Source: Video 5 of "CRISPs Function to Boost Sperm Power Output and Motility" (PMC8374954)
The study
CRISPs are cysteine-rich secretory proteins found mainly in the male reproductive tract. The authors film sperm from mice lacking CRISP1, CRISP2, CRISP4, or both CRISP1 and CRISP4, and from wild-type littermates, and trace the tail in each frame to measure how it beats. Mouse sperm meet CRISP1 in the epididymis, where they mature.

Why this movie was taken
It is the representative example for Crisp1 knockout mice. One sperm from the cauda epididymis is stuck by its head to a glass slide, with its tail free to beat. It is in modified TYH medium with BSA at 25 °C, and no recombinant protein is mentioned for this video. Single panel, dark-field: there is no fluorescent marker, and brightness is scattered light. Recorded at 400 frames per second, but about half the frames in this file are repeats, so the time per frame is uncertain. No clock or scale bar; a mouse sperm is about 110 µm long.

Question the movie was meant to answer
How does the tail of a sperm without CRISP1 move, in shape, extent along its length and rhythm?

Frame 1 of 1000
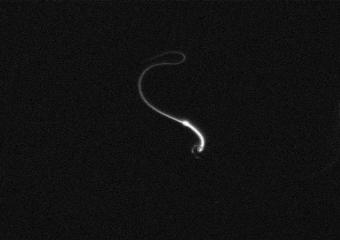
A mouse sperm is held by its head so that the tail's motor can be studied without swimming. Inside the tail, the axoneme's dynein arms burn ATP to slide neighbouring microtubule doublets. Anchoring at the base and elastic resistance turn sliding into bends, which normally travel toward the tip; intracellular Ca2+, pH and cAMP tune their asymmetry and rhythm. Here the hooked head scatters weakly beside the base of the tail, while the mitochondria-wrapped midpiece scatters strongly. A swelling at the midpiece's far end is probably a retained cytoplasmic droplet at the annulus, common in cauda sperm. Beyond it runs the thinner principal piece, which dims as it tapers.

This male lacked CRISP1, which sperm normally acquire in the epididymis. In other work CRISP1 inhibits the Ca2+ channel CatSper and modulates the cold-sensitive channel TRPM8, so its loss could alter the Ca2+ that shapes the beat.

The tail is now bent along its whole length: the midpiece curves one way, the principal piece sweeps through a deep opposite arc, and the distal tail turns back in a tight hairpin. Alternating bends suit a wave of sliding passing along the axoneme, but one frame cannot show travel, rhythm or any effect of the missing protein.

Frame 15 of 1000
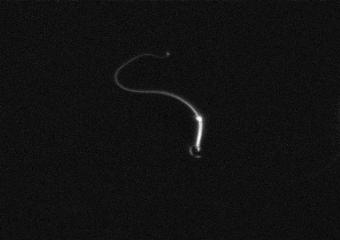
The axoneme is passing its bends from base to tip, so the alternating curves described earlier now prove to be a travelling wave. The midpiece bend first deepens, until about frame 7. It then unwinds from the head outward and starts past the annulus into the proximal principal piece, with the same sense of curvature. Ahead of it, the opposite arc shifts distally and tightens, while the hairpin shrinks and runs almost entirely off the tip.

Dyneins on one side of the axoneme are probably switching off behind each bend as sliding advances ahead of it. Whether curvature, sliding or load triggers that switch cannot be seen. The arc may tighten because the tail becomes more flexible as its outer dense fibres taper.

The bend stays strong far from the mitochondria; in other work, glycolysis along the principal piece helps supply ATP there. This cell can therefore propagate a wave along its full tail without CRISP1, but no full cycle has yet shown its rhythm or symmetry.

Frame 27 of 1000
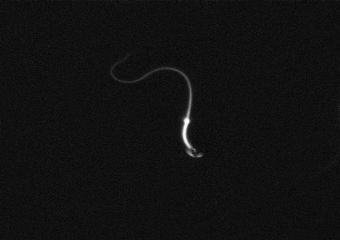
The axoneme has reversed the direction of sliding at its base and begun the opposite half of the beat. The midpiece passes through straight, then builds a bend of opposite sense that deepens steadily; dyneins on the other side of the axoneme are probably now dominant there. This stiff region, wrapped in mitochondria and thick outer dense fibres, is thus actively bending.

The bend that passed the annulus earlier has moved along the principal piece and sharpened. The distal arc, with the same sense as the new midpiece bend, has shifted closer to the tip, so the tail now holds alternating bends spanning nearly a full wave. The tip fades, perhaps by leaving the focal plane, so its final curvature is uncertain.

The head also turns as the midpiece bends, so its attachment appears to allow some pivoting, and torque reaches the head. Without CRISP1, this cell can reverse its basal bend, but only a complete cycle will show rhythm and symmetry.

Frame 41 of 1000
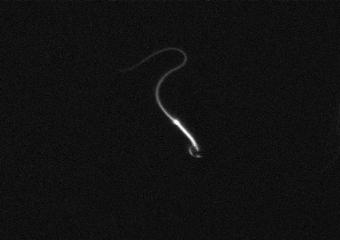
The axoneme has carried its second basal bend out of the midpiece and appears to be reversing again at its base. The bend that filled the midpiece crosses the annulus and becomes a broad arc in the proximal principal piece, while the midpiece straightens. A slight opposite curve then appears beside the head, in the sense seen at the start, so the motor has nearly come round to its opening phase. This curve probably marks dyneins on the first side regaining dominance, but passive bending against the stuck head, which pivots again, could contribute.

Farther along, the earlier bend advances and tightens into a hook, while the most distal arc runs off the tip and leaves the end nearly straight. A bend thus sharpens again as it moves distally, as expected if the tail becomes more flexible.

Without CRISP1, this cell sends bends of both senses along the tail. Whether they match in size and timing needs further cycles.

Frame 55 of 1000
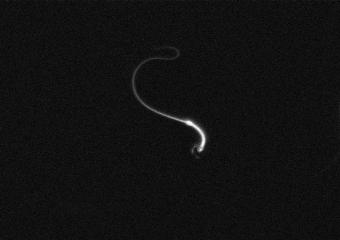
The axoneme has committed to the basal reversal that had just begun, closing roughly one full beat cycle. The curve beside the head grows and spreads until it fills the midpiece, strongest in the half nearest the head. Such growth in the stiffest region makes active sliding, probably by the first side's dyneins, a better explanation than passive bending alone, although the head turns again and may share the load.

Downstream, the proximal principal piece straightens as its arc moves distally, opening into a deep, rounded bend. The hook ahead of it narrows into a hairpin as it nears the tip, so tightening is most evident distally. The fading tip may be out of focus.

The tail is again close to its opening shape after about 54 file frames. Depending on how repeats are counted, that allows roughly 7–15 beats per second, but the low end is more likely, since other tethered mouse sperm in similar medium beat at about 7 per second (PMC8159377). This cell can cycle without CRISP1; regularity needs more beats, and any effect of its loss needs wild-type comparison.

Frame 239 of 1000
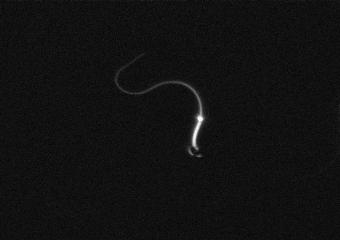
The tail's motor is holding a steady oscillation: the same bends return every 52–58 file frames, and the shape seen at frame 55 recurs three beats later at frame 219. The small spread has a pattern, because the longest of these beats is also the one whose midpiece bends deepest. Otherwise the waveform repeats closely, which suggests that ATP supply and the signals tuning the dyneins, including Ca2+, did not shift much, although Ca2+ itself is not measured.

The comparison also reveals asymmetry. The midpiece and annulus together turn by about 90–100° in one sense but only 50–60° in the other, and the deep bend takes longer to build than to unwind past the annulus. One group of dyneins may slide farther before switching off, or the midpiece may have a resting curvature; Ca2+ can bias mouse sperm beats, but the stuck, pivoting head could also contribute.

Both bends still reach the distal tail, so this CRISP1-deficient cell beats regularly along its full length. A biased beat is not in itself abnormal: mammalian sperm show one even when uncapacitated (PMC8159377).

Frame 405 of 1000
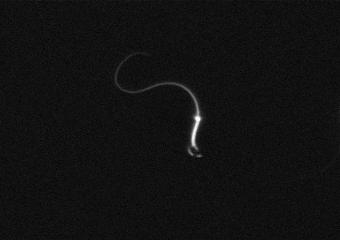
The axoneme sustains the same beat about three cycles later, but beat length wanders: successive beats last about 54, 56 and 61 file frames. The slowest spends its extra time deepening the midpiece bend, while the opposite half-beat hardly changes, so the timing of one switch probably varies rather than the whole motor slowing. A brief jump and hold near frame 247 lies in the file, not the sperm. Midpiece and principal piece otherwise pass through nearly the same shapes, with no visible loss of amplitude.

Following single bends shows that each needs longer than one beat, roughly 1.4, to travel from the head to the tip. The base therefore launches a new bend while the previous one of the same sense is still a distal hairpin. Bends of both senses take about the same time, but the one that starts deep in the midpiece narrows to a hairpin, while its opposite stays a broad arc, becoming only a moderate hook near the tip.

This refines the earlier flexibility explanation: taper alone should sharpen both. Because the hairpin is short and passes quickly while the broad arc lasts longer, the distal tail does not share the midpiece's average curve. A difference between the two sides' dyneins is therefore a better guess there than one resting curve, although out-of-plane tilt could exaggerate the hairpin.

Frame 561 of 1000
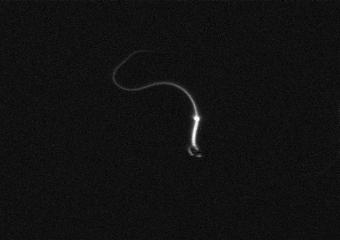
The axoneme has run three more beats without visibly changing state. Bends of both senses still arise in the midpiece and reach the distal tail, and the deep midpiece bend still becomes the distal hairpin, while its opposite remains a broad arc. Beats now last roughly 51–54 file frames, shorter than the slowest before. Their deep bends are also slightly shallower, so the difference looks like a real change in how long that bend is allowed to grow, not a general rise in motor speed.

The head pivots back and forth with the beat and returns to nearly the same pose each cycle. Its attachment therefore probably yields elastically to the tail's torque rather than slipping, so a changing anchor is not reshaping the waveform.

In other work, capacitating conditions can raise Ca2+ and cAMP signalling and shift mouse sperm toward hyperactivated beating over tens of minutes. This interval lasts well under a second, so steadiness here shows a stable short-term set point for this CRISP1-deficient cell, not whether it could make that transition.

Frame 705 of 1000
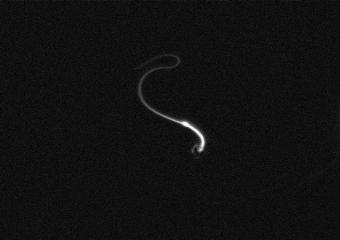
The axoneme stays in the same beating state for about two and a half more cycles, lasting roughly 50, 59 and 53 file frames. The short beats seen before have therefore not become a trend. The longest again has the deepest midpiece bend, so beat length keeps following how long that bend grows.

This adds timing to the asymmetry. The midpiece curves in its deep-bend sense for about three fifths of the beat, but in the opposite sense for only about a third, passing through straight between them. The opposite phase keeps nearly the same length in short and long beats; the deep phase takes up almost all of the variation. The midpiece's average curvature is thus offset, consistent with biased dynein activity or a built-in resting curve.

In other work, different Ca2+ sources bias mouse sperm bends toward or away from the head's hook. The hook's direction is too uncertain here to make that test, and total Ca2+ has been reported normal in Crisp1-null sperm (PMC8712725), so this cell's bias cannot be assigned to Ca2+ or to the missing protein.

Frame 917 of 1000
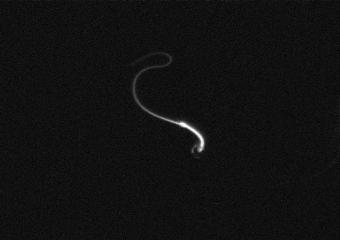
The axoneme holds the same beat for four more cycles. The tail at frame 917 nearly matches frame 705 at the same point of the beat, giving about 53 file frames per cycle. The deep midpiece bend still becomes the distal hairpin, so over roughly 17 beats this CRISP1-deficient cell shows no obvious fatigue or change of set point.

The latest beats clarify how the deep bend is released. It starts beside the head and fills the midpiece, most of it building over about a quarter of a beat. The midpiece then loses most of it within about a sixth of a beat, so release is faster than growth but not a snap. When the midpiece is straight, a bend of about 25° remains at the annulus before it rounds out in the proximal principal piece. The mitochondrial sheath ends there, so a step in stiffness could help hold the bend at that point, alongside dynein switching; glare from the droplet may exaggerate the angle. The presumed droplet stays in place as bends pass, so it does not block them.

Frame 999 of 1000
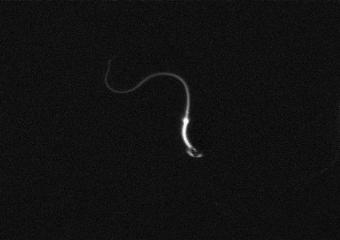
The axoneme completes about one and a half more beats and ends in the same state. Its shape recurs after roughly 50–57 file frames, making about 18 beats in all, so dynein activity, ATP supply and anchoring probably stayed balanced over this short recording.

The final cycle shows where the bias lies. The midpiece swings both ways, but the principal piece never sweeps symmetrically about the head: it stays mostly on the side toward which the deep bend turns it. That follows from the base, because the midpiece and annulus keep an average turn of about 30° in the deep-bend sense. The proximal principal piece averages nearly straight, and the distal tail curves back the other way. A single resting curve along the whole tail does not fit; the midpiece offset could come from unequal dynein activity, resting shape or the head's pose on the glass. Other tethered mouse sperm, wild-type included, also average one curve in the midpiece and the opposite in the principal piece (PMC8159377). In a free cell, such an offset would probably curve the swimming path unless the cell rolled.

This CRISP1-deficient sperm can thus start, reverse and propagate bends from head to distal tail in a regular rhythm. Whether missing CRISP1 subtly changed frequency, amplitude or asymmetry requires traced beats from many knockout and wild-type cells.

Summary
The sperm tail is a self-organizing motor. Dynein arms use ATP to slide the axoneme's microtubule doublets, and anchoring at the base plus elastic resistance turns sliding into bends. Dynein switching between the axoneme's two sides, inferred here rather than seen, would reverse them. In this CRISP1-deficient cell, bends of alternating sense arise beside the head and travel distally. The midpiece bends deeply one way at frame 1, is passing that bend on at frame 15, curves oppositely by frame 27, and returns close to its opening shape by frame 55. Each bend outlasts a beat, taking roughly 1.4 beats to travel the tail.

About 18 beats pass, averaging 54 file frames and ranging from 50 to 61, with no clear trend. Frames 1 and 705, thirteen beats apart, nearly match. Counting repeats differently gives 7–15 beats per second, but about 7 is more likely: the paper's other clips are quoted at 4.7–7.7 and other tethered mouse sperm beat near 7 (PMC8159377). ATP supply and regulatory signals, though unmeasured, probably stayed steady.

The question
The tail of this CRISP1-deficient sperm beats as a regular, asymmetric travelling wave. Bends of both senses start in the midpiece and reach the distal tail (frames 1, 15, 27, 41 and 55), although the faint tip is uncertain. The midpiece and annulus turn by 90–100° one way and 50–60° the other. The deep bend becomes a distal hairpin (frames 1 and 705); its opposite stays broader (frames 239 and 999). The principal piece lies mostly to one side of the head because the midpiece's average turn, about 30°, points it there; its own average curve is slight and, distally, opposite.

The movie answers shape and extent clearly for this cell and rhythm partly: regularity is clear, absolute frequency is not. It cannot show what loss of CRISP1 changes. A biased beat is normal in tethered wild-type mouse sperm (PMC8159377), so an effect needs traced beats from many knockout and wild-type cells.

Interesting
First, beat length follows the deep midpiece bend. Its phase lasts 30–40 file frames and reaches greater depth the longer it lasts, while the opposite phase stays at 18–21. The switch ending the deep bend may therefore not fire at one fixed curvature. I am confident of the correlation in this cell, not the mechanism. Traced beats from other cells, and from cells under changed viscous load, would test it.

Second, the deep bend sharpens into a hairpin while its opposite does not, and average curvature reverses along the tail. One resting curve cannot explain both; unequal dynein activity, perhaps set by Ca2+, could contribute, though total Ca2+ has been reported normal in Crisp1-null sperm (PMC8712725). Curvature traces referenced to the head's hook, with Ca2+ imaging, and the resting shape of dynein-inhibited tails would help. When the midpiece straightens, about 25° of bend remains at the annulus; a stiffness step where the mitochondrial sheath ends could hold it there, though droplet glare may exaggerate it.

Third, the swelling near the annulus is probably a retained cytoplasmic droplet. It could reflect incomplete epididymal maturation or add local load, yet bends pass it. Confidence in its identity is fairly high, but any link to CRISP1 is speculative, since droplets are common in cauda sperm. Counting droplets across genotypes and comparing beats with and without them would test both ideas.

